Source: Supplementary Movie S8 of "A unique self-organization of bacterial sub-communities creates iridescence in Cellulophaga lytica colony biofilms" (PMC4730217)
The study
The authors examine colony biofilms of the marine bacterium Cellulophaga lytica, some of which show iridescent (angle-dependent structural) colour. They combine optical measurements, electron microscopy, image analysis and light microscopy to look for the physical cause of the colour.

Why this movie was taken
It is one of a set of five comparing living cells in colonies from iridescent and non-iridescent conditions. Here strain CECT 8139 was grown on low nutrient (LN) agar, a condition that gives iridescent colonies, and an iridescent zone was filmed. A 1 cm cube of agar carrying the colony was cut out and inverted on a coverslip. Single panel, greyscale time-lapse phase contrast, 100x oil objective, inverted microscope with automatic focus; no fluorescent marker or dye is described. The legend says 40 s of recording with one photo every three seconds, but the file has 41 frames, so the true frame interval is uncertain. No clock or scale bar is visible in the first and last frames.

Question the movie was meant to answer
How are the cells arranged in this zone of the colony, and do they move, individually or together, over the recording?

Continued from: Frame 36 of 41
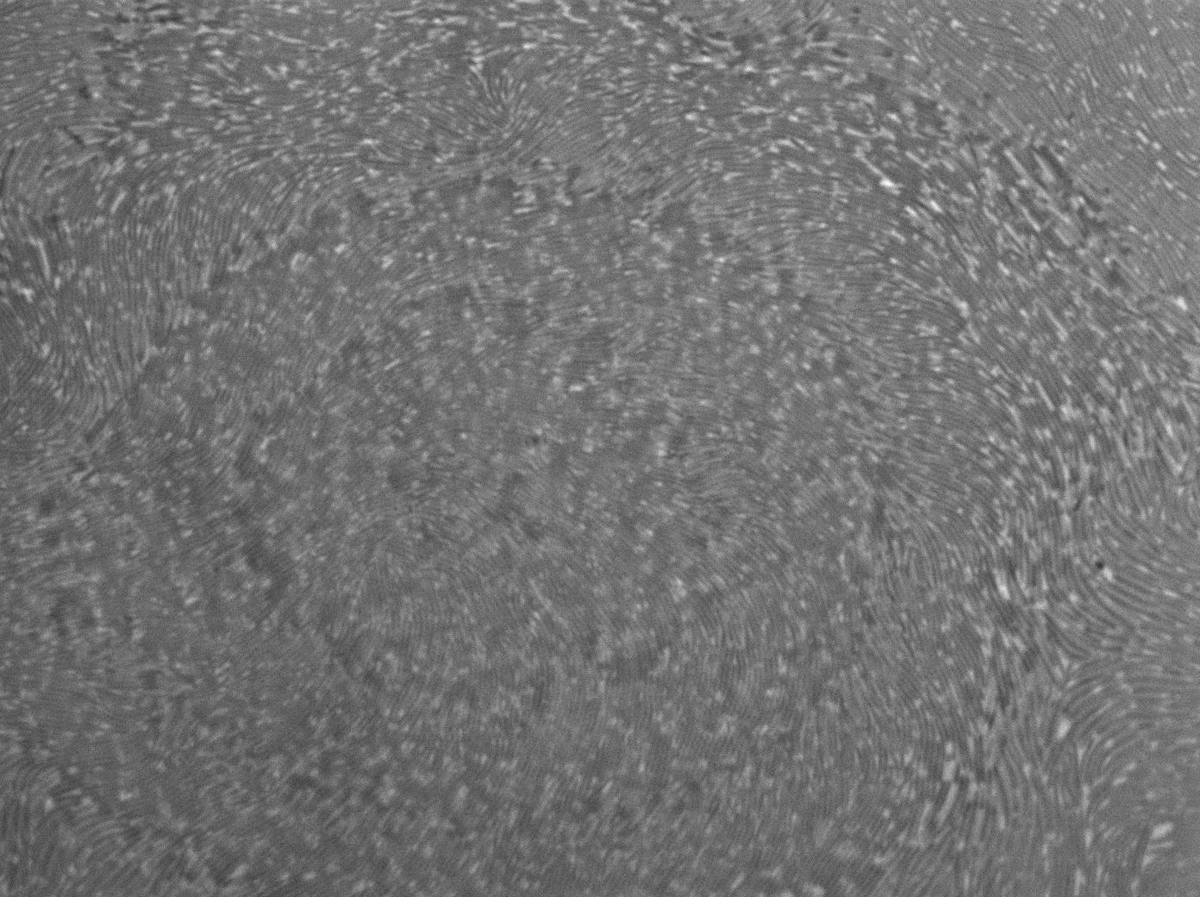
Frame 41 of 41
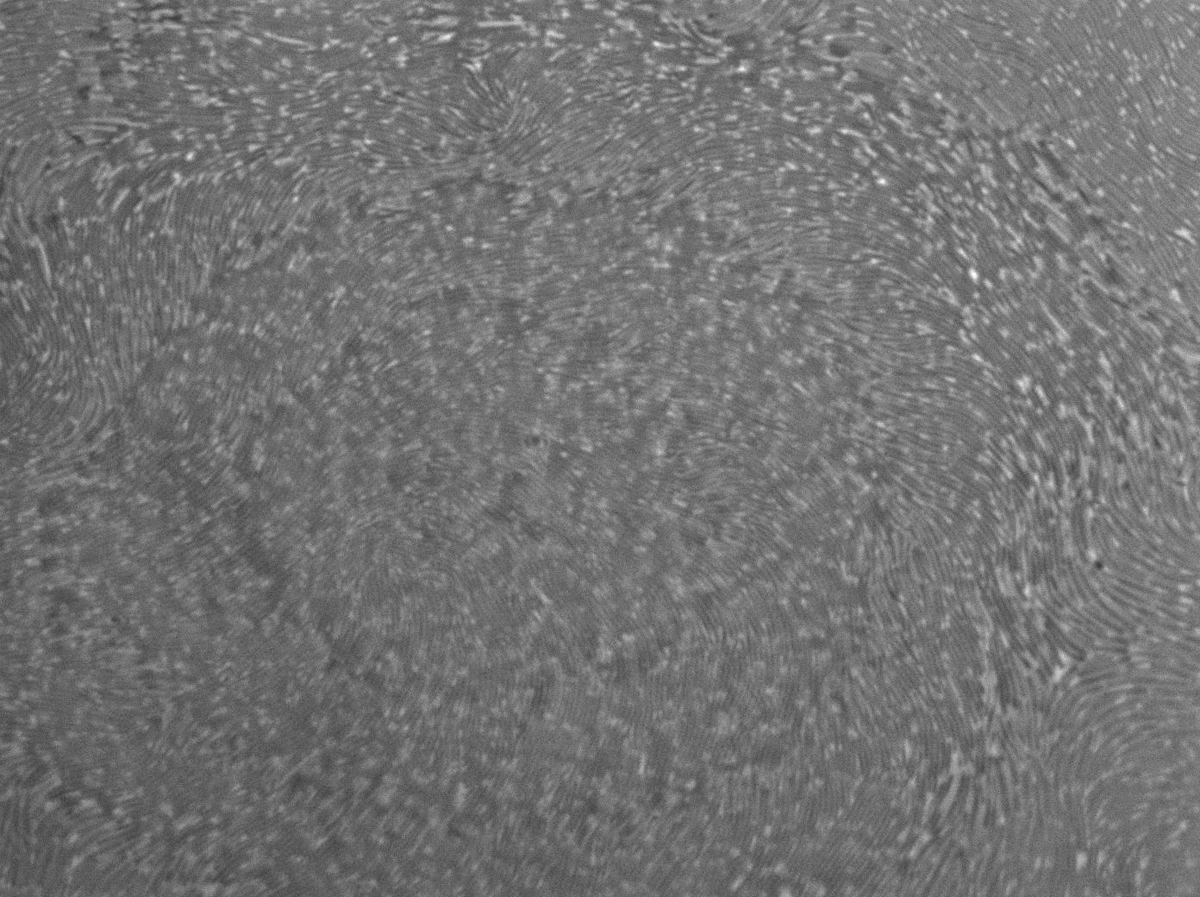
The rods have now almost closed the lower-right pocket that outlasted the other gaps. Its slivers shrink to one small fleck, which has moved outward with the turning files, and continuous curved files run through the earlier site. Closure thus combines cells sliding in with the gap being carried away.

Along the inner side of the right-hand band, an older gap shrinks while two others appear partway through the interval and last to the end, where the smooth arcs meet coarser rods. The gap below the three-way junction is lost and another bright one now sits closer to its centre. Gaps are thus probably being exchanged as rods slide past one another, much as vacancies turn over in a crowded material.

The junction, upper fan and dark speck still hold position. The stream that began the recording is still running along the band, over the upper zone and down the opposite flank, at a similar pace, having carried typical moving flecks about four or five rod widths' worth of distance overall. This iridescent zone behaves as an ordered, flowing packing: cells travel along their files while domain-scale alignment persists. Gliding is the likely driver, though the optical spacing remains unmeasured here.

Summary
Rods of *Cellulophaga lytica* form a confluent sheet in which close packing aligns neighbours into curved domains, much like a liquid crystal. The cells stream through this pattern without dissolving it. Times are given as frames because the interval is uncertain (about 1 or 3 s).

In every part of the recording, most moving flecks (probably gaps between cell ends) advance along the rod axis in one common sense: up the right-hand band, over the upper zone and down the opposite flank, around a grainy centre that barely moves. Below the three-way junction, some files turn away into the corner. Moving flecks typically cover about a tenth of a rod width per frame, or four to five rod widths in all, and a minority go the other way. The upper fan and the junction stay in place. Coarse, wavy profiles on the band's outer border became more parallel from frames 16 to 31. A gap, probably cell-free, opened on the sharp bend below the junction around frames 9–11, became a triangular pocket by frame 18, was largest near frames 30–32, broke up by frame 36 and had almost closed by frame 41, drifting outward with the files. Gaps elsewhere opened and closed faster.

The simplest reading is that rods glide along their neighbours, probably powered by a type IX secretion-linked motor as in *Flavobacterium johnsoniae* (PMC8986121).

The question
The movie largely answers it. The cells are dense and locally parallel, in curving domains that meet at persistent defects; the arrangement of the grainy centre is less certain. They move, and they move together: a sustained, curved stream carries cells along their files, with some individual slippage and counter-movement. Still landmarks, the still centre and opposite directions in neighbouring regions exclude whole-sample drift. In the companion movies of non-iridescent colonies (the same strain on sNA agar, and strain CIP 103822), the cells show little or no such rearrangement once sample drift is removed, which agrees with earlier reports that gliding was not seen in these conditions and that a gliding-defective mutant is almost non-iridescent (PMC3531331). This links motility with the iridescent condition, but the movie does not measure optical spacing and cannot show that the streaming causes the colour.

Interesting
1. The fan and three-way junction stay put while files stream past them (frames 1–41). Defects may guide the flow, splitting it at the junction. I am confident of the persistence and of the stream, less so of its cause. Tracking sparse fluorescent cells in an unlabelled colony, with and without a gliding mutant or proton-gradient inhibitor, would test this.

2. The pocket formed where files turn most sharply, outlasted gaps in aligned regions and moved with the stream. Cells leaving a bend faster than others fill it may create temporary faults in a photonic packing. Confidence is low to moderate, since this is one pocket. Measuring many gap lifetimes against local curvature and speed, with a membrane dye to confirm they are empty, would test it.

3. The grainy centre is nearly still while the surrounding cells stream. It may be a slower or deeper layer, or rods tilted out of the sheet, which could alter local reflection. Confidence is low because it is poorly resolved. Confocal stacks over time, matched to reflectance maps, would distinguish these.

